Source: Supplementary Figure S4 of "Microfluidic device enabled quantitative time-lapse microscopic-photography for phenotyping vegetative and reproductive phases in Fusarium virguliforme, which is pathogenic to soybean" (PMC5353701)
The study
The authors build a 20-channel device of PDMS silicone on a glass slide, put it on a motorised microscope stage, and use it to film germination, mycelial growth and sporulation of a soybean-pathogenic fungus.

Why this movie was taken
It belongs to the sporulation experiment. Conidiospores were suspended in minimal medium with a polyamine as the only nitrogen source and loaded into channels 40 µm deep; fields containing one or two spores were chosen. The strain is probably wild-type Mont-1; whether the polyamine is spermine or spermidine is not stated for this file. It is one grey-scale field from a stereomicroscope, with no fluorescent marker. Images were taken every 1.5 h from 24 to 120 h after suspension, which fits the 65 frames; no clock is printed. Scale bar 100 µm.

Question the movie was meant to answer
How does the mycelium change over this period, and where, when and how are conidiospores produced, if at all?

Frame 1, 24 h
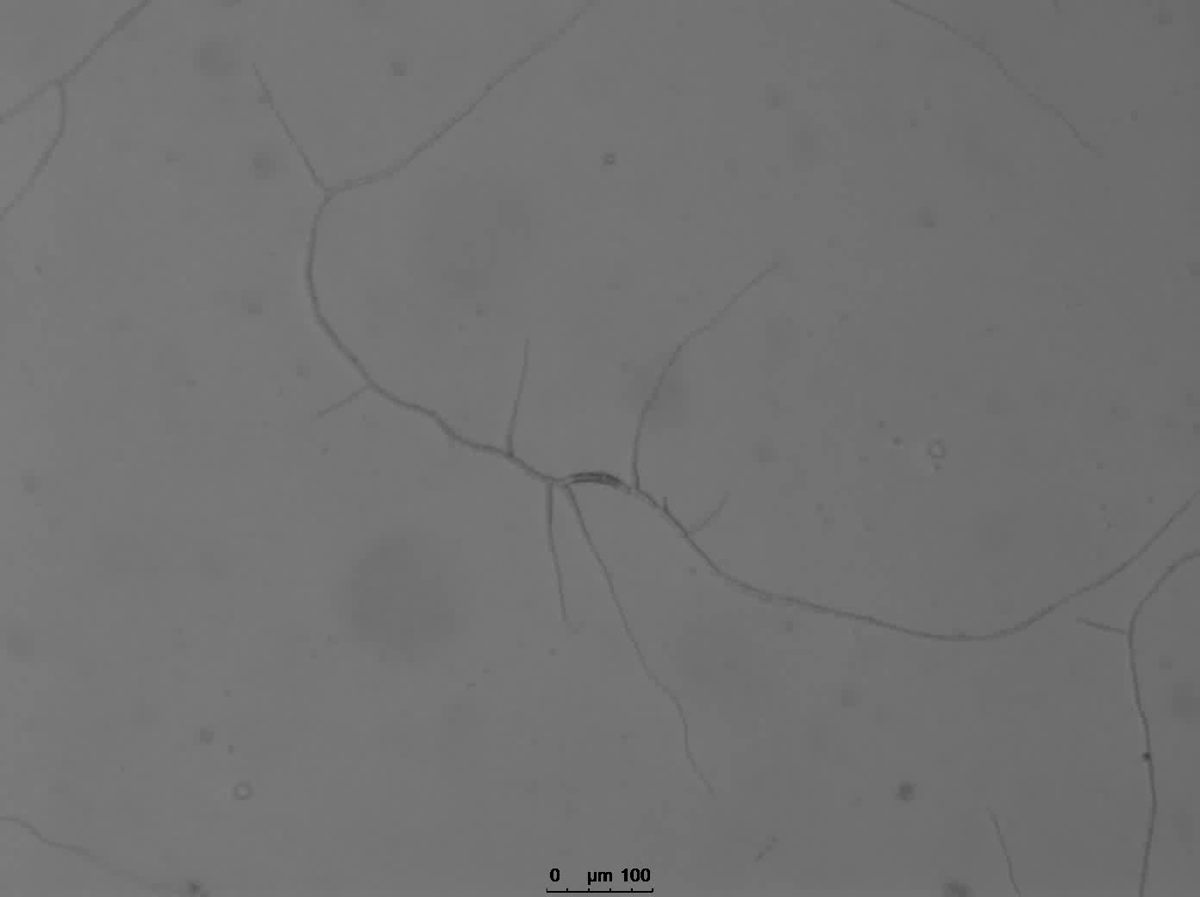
A single *Fusarium virguliforme* conidiospore has germinated into a young colony, and it is still purely vegetative. The curved, thicker, darker body at the centre, about 50 µm long, is most likely the parent spore. A hypha leads away from each end, as expected of bipolar germination, and both run more than half a millimetre to leave the field. Fungal hyphae lengthen only at their tips, where vesicles deliver membrane and wall-building enzymes, while cytoplasm behind supplies them. New tips arise as side branches: here about half a dozen cluster near the spore, on the oldest hyphae, from roughly 50 µm to more than 300 µm long, and the leading hypha forks farther out. Hyphae entering from the margins probably belong to neighbouring spores.

The colony's only nitrogen is a polyamine, which it must import and probably oxidise to release usable nitrogen, besides any reserves the spore carried. Sufficient growth shows that supply is not blocking extension. The experiment asks whether and when this mycelium switches to reproduction. In *Fusarium* generally, short side cells called phialides bud off conidia repeatedly from their tips. I see no conidia or clear phialides yet; one tiny stub beside the spore could be either a new branch or a future conidiophore, which only its later growth can settle.

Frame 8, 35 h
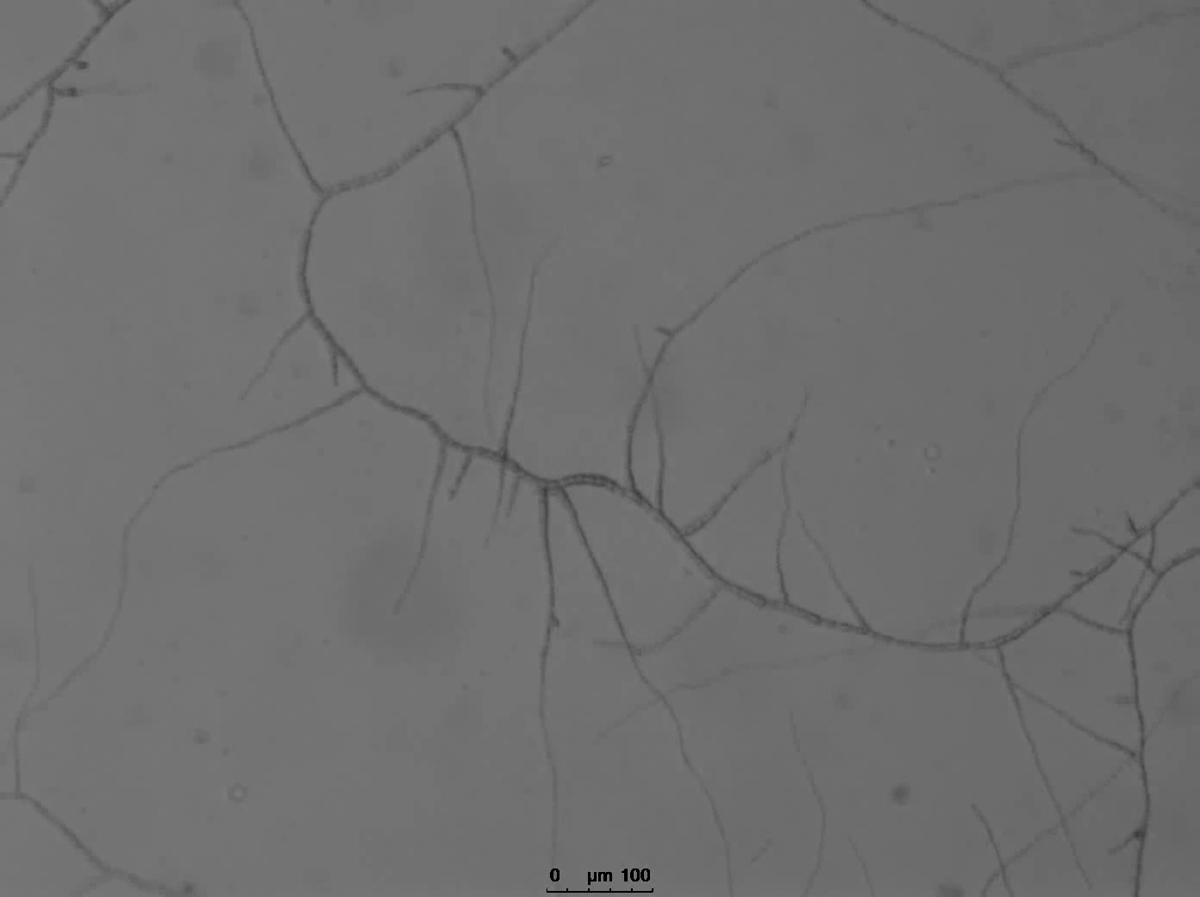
The colony is now filling in its territory by branching, and some new branches have begun to stop early. The unresolved stub beside the spore proved vegetative, becoming a hypha more than 150 µm long. The long branch toward the left extended at roughly 40–60 µm per hour and met a hypha from the left margin at about 33 h, so nutrients and polyamine nitrogen are still supporting tip growth. Most new tips broke out of older hyphae between about 25 and 30 h, probably where cytoplasm supplied more vesicles than the existing tips could use.

Other outgrowths left of the spore behave differently: one peg has stayed about 40–50 µm long since 30 h while darkening, and a longer neighbour stalled around 32 h. A similar short peg stands beside the upper-left bend. Together with short paired stubs on distant hyphae, they are candidate conidiophores, but arrested branches would look alike. I see no conidia.

Parent hyphae look thicker and darker, probably from widening, vacuoles or thicker walls, though focus may contribute. Branches meet neighbouring hyphae; fusion or mere crossing cannot be distinguished.

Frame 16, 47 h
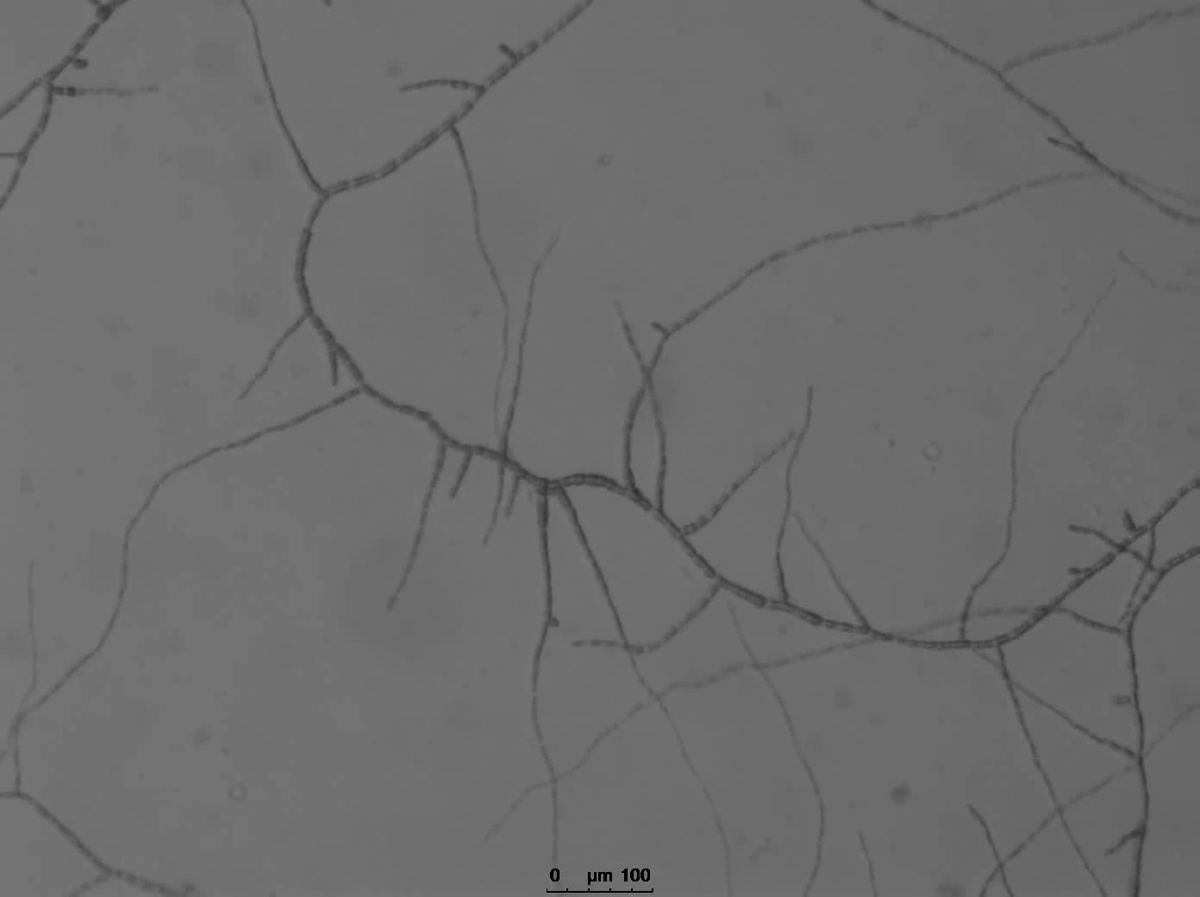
The colony has nearly stopped extending, though much of its territory is still empty. A hypha crossing below the main one advanced roughly 150 µm, almost all by 41 h, and then halted. Another grew up to the main hypha by about the same time. Most spore-side branches gained little or nothing.

Space is therefore unlikely to be the limit. Tips are probably short of materials because usable nitrogen, carbon or oxygen is running down in the shallow channel, though self-inhibition could also slow them.

Meanwhile the established hyphae darken and show alternating dark and light stretches, and thin branches become more distinct. Resources may be going into wall thickening, vacuoles or storage material rather than new length, although focus could add to the contrast.

The short pegs left of the spore and the paired stubs on distant hyphae persist, darker but scarcely longer. Nitrogen shortage favours conidiation in many fungi, yet I see no conidia, so these remain only candidate conidiophores.

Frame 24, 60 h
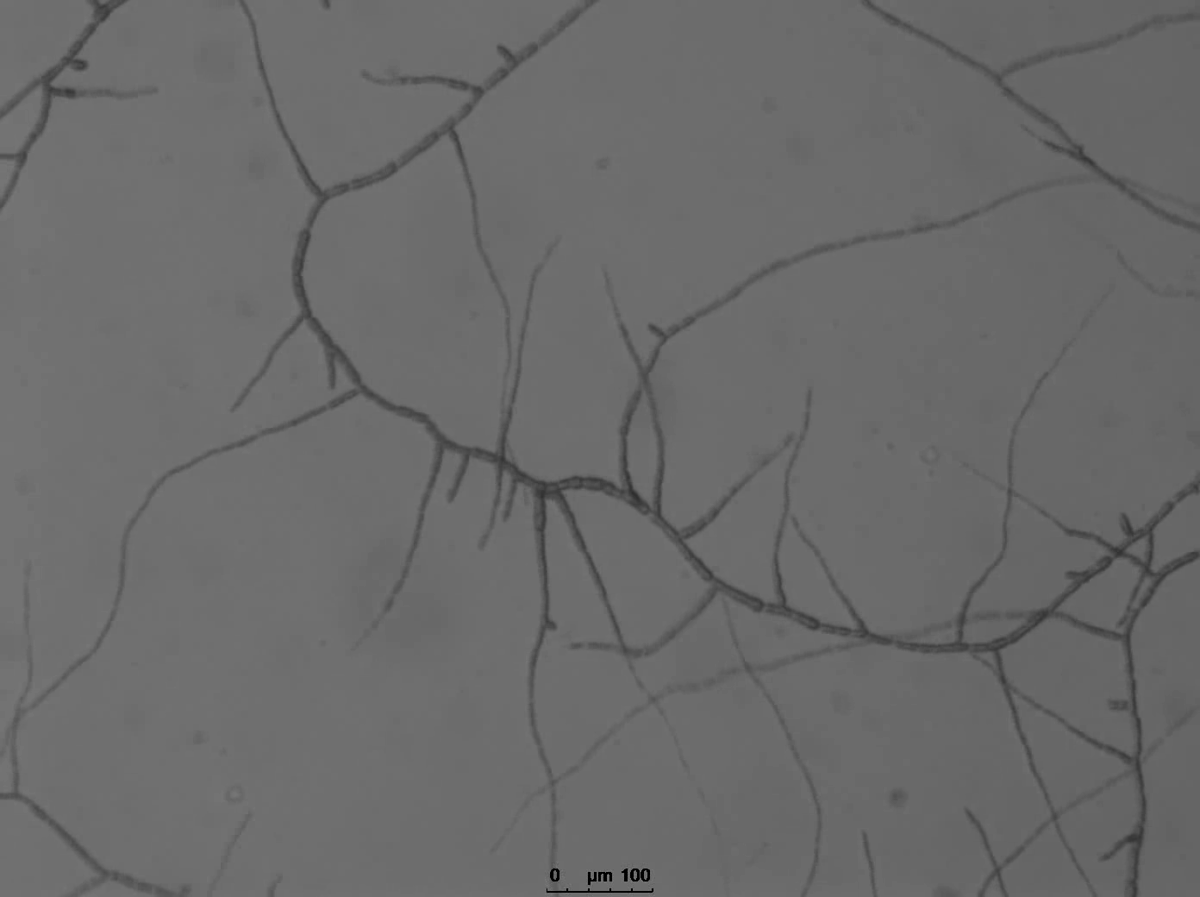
Growth has not shut down: the colony now extends slowly through a few tips while most stay arrested. A branch below the spore, one above it and a slender branch on the upper hypha each gained only about 35–50 µm in 13 h, a tenth or less of the early rate. Near the right-hand junction, a short branch long at rest restarted at about 50 h, sending out a thin, pale hypha for about 130 µm, most of it by 57 h. Other tips beside these did not move, so no colony-wide restart occurred. The one fast tip belongs to a hypha that entered from the lower margin at about 58 h at roughly 40 µm/h, perhaps supplied from outside the field.

Patchy, thin extension suggests that tips draw on scarce, locally supplied material. In other fungi, starving mycelia recycle older cytoplasm by autophagy and feed exploratory hyphae; that probably fits here, since older hyphae look increasingly segmented, with dark stretches separated by pale gaps, possibly septa or vacuoles. Slow polyamine use could give the same trickle.

The short pegs beside the spore and distant stubs neither lengthen nor release anything visible. I still see no conidia, and arrested branches become a likelier reading.

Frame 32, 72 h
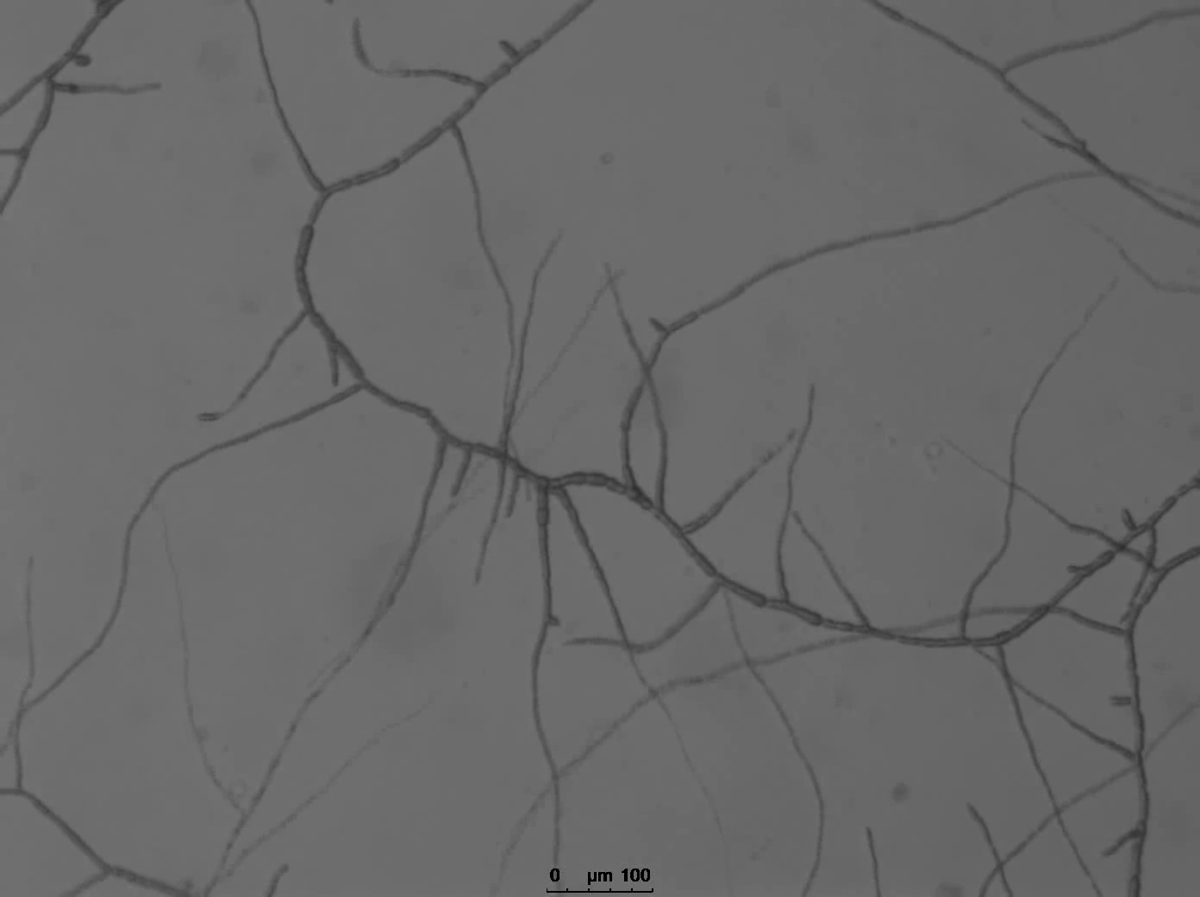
Fast exploratory growth has returned, led by a hypha from outside the field, while two slow branches have probably begun making conidia. The hypha from the lower margin met the tip of the long branch left of the spore at about 63 h, but the two passed side by side: the branch tip crept on a little, and the newcomer continued along the branch and past the spore. It kept up about 45–60 µm/h and crossed another resting tip at 72 h without slowing. This was therefore not end-to-end fusion, though a side contact could still join them. The newcomer also put out a side hypha at about 63 h, which slowed as it reached the long left-hand hypha. Another thin hypha set out from near the lower margin.

Such speed beside arrested tips makes uniform medium exhaustion an unlikely cause of the earlier arrest, unless the newcomer carries material from elsewhere; local supply or tip control matters more.

On the slender upper branch, the tip turned aside and thickened at about 61–63 h, and has grown into a dark, curved segment about 50 µm long, close to parent-spore size. The branch below the upper-left bend has ended since about 69 h in a short, dark, blunt segment. Both are possibly early conidia; neither has come free.

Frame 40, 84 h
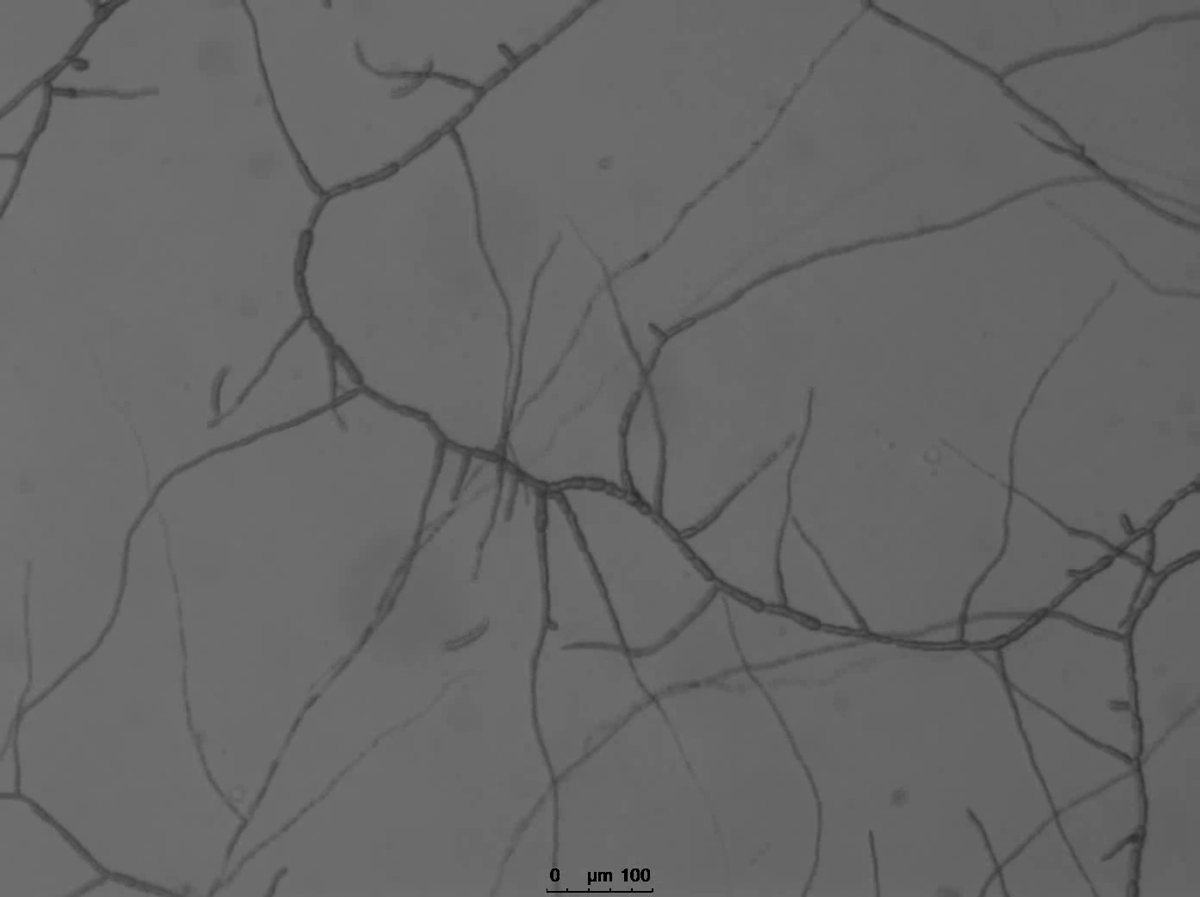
The colony has begun to reproduce: three slender branches have shed curved conidia from their tips. On the upper branch, the dark end segment came away by about 75 h and lay across the branch by 78 h, while the tip began to build another. Below the parent spore, one branch swelled at its end by about 74 h, and the swelling grew into a tapered body by 80 h. By 83 h that body, nearly 50 µm long and so about parent-spore size, lay free, and the branch ended where it had at 72 h. The added length was therefore spore, presumably budded from a phialide and cut off by a septum. The dark tip below the upper-left bend was indeed a young conidium; it lengthened to about 50 µm, swung aside by 81 h, probably detached, and a new stub followed by 84 h.

Some slow branches were thus conidiophores. The short peg beside the bend, at rest since about 35 h, also restarted at about 75 h and now ends in a thin extension with a thickened tip; the pegs left of the spore remain barren. Growth continues too: the thin newcomer held about 50 µm/h and reached the upper-right hypha at about 80 h. Reproduction therefore need not await colony-wide starvation; local tip state probably matters.

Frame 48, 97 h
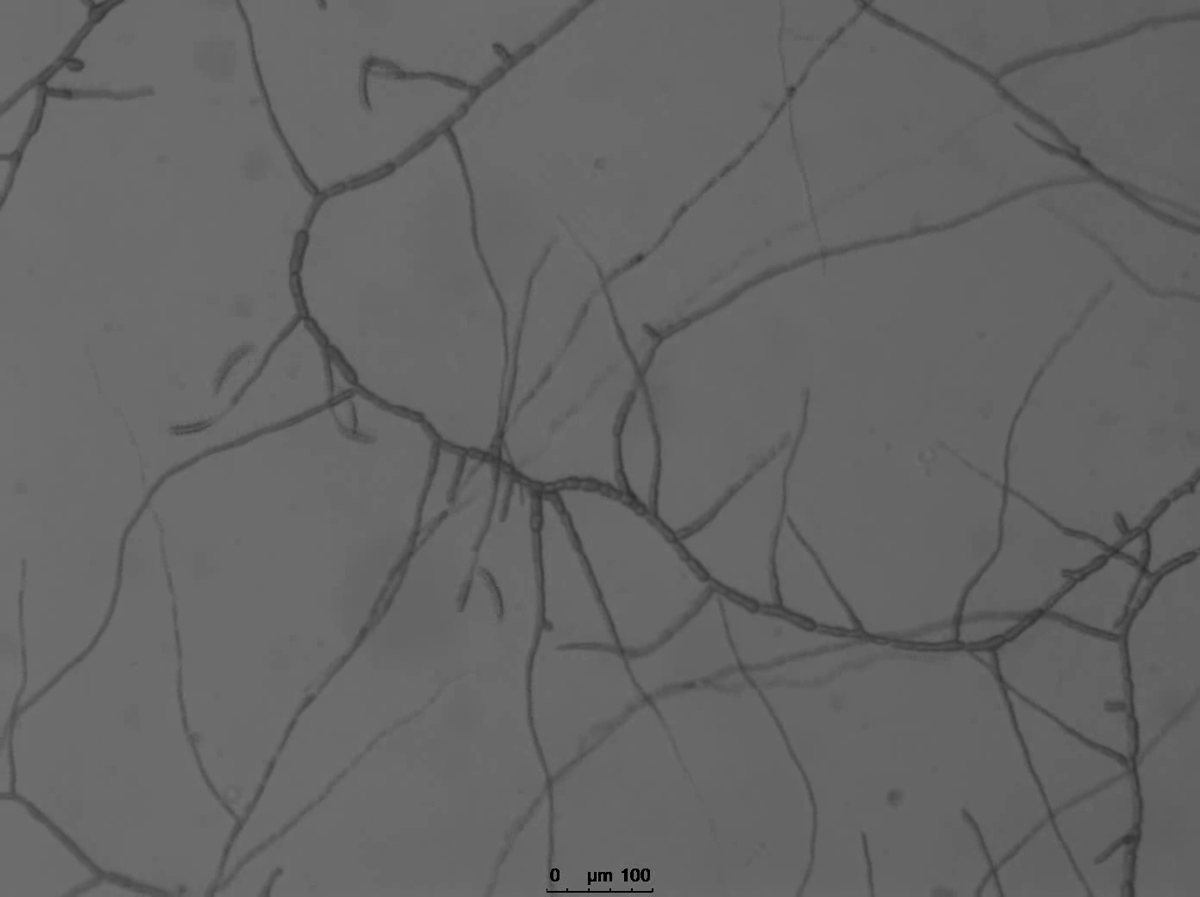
The conidiophores are now working repeatedly: three tips that had each made one conidium have built a second in the same place. Below the parent spore, the branch tip swelled again by about 89 h and now carries a dark, tapered body about 35 µm long, while its first spore drifts nearby. The branch below the upper-left bend likewise has a second terminal body of about 35 µm, and its earlier spore has floated off. On the upper branch the second body reached full length and swung loose between 95 and 97 h. In *Fusarium graminearum* conidia can also bud straight from hyphae at low frequency (PMC3448628), but repeated use of one spot favours phialides, whose fixed openings extrude successive spores.

The once-arrested peg beside the bend now carries a curved, sideways body at its extended tip, and a second tip next to it has been forming another since about 89 h; both are probably conidia. A long rest therefore did not rule out sporulation.

Free conidia show no germ tubes. Most other tips, including the pegs left of the spore, stay arrested, but a new thin hypha entering from the upper margin advanced at roughly 40 µm/h after 92 h. Vegetative growth and sporulation still coexist.

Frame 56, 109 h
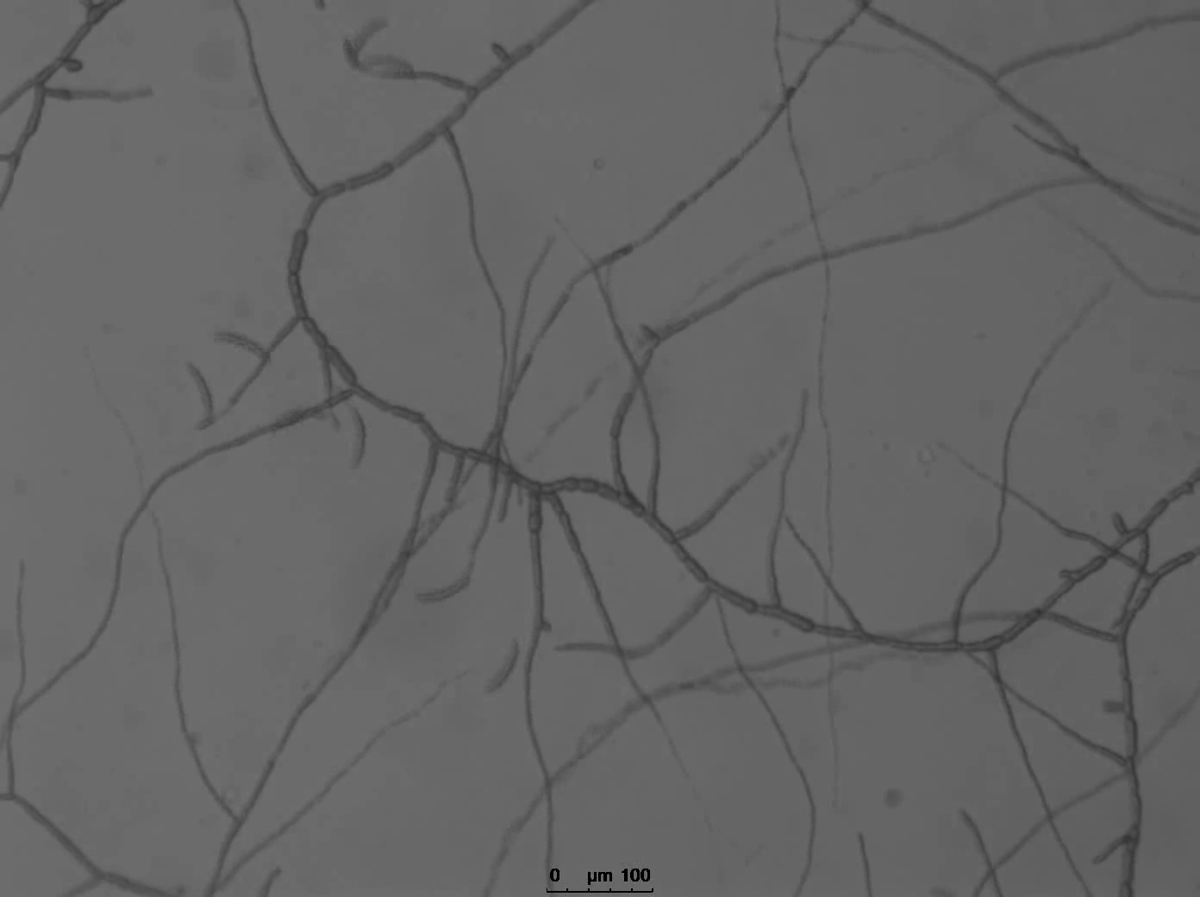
The conidiophores are completing their second round of spores and starting a third, each tip working to its own timetable. Below the upper-left bend, the second conidium came loose at about 100–101 h, and a short new stub shows at the tip by about 107–109 h. Below the parent spore, the second grew to roughly 45 µm and swung sideways by 108 h, probably cut off by its septum but still lingering at the tip. Its predecessor was freed around 83 h, so one cycle here takes about a day. The former peg's sideways body swung free by 101 h and settled along the neighbouring hypha, supporting its identity as a conidium; the body from the tip next to it came loose by about 106 h. On the upper branch, two loosened conidia stay beside the tip, where a short dark body, probably a third, has appeared since about 103 h.

Meanwhile the thin hypha from the upper margin held about 40 µm/h, crossed the main hypha without stopping and put out a side branch. Sporulation therefore still does not replace vegetative growth. The pegs left of the spore remain barren, and I see no germ tubes on free conidia.

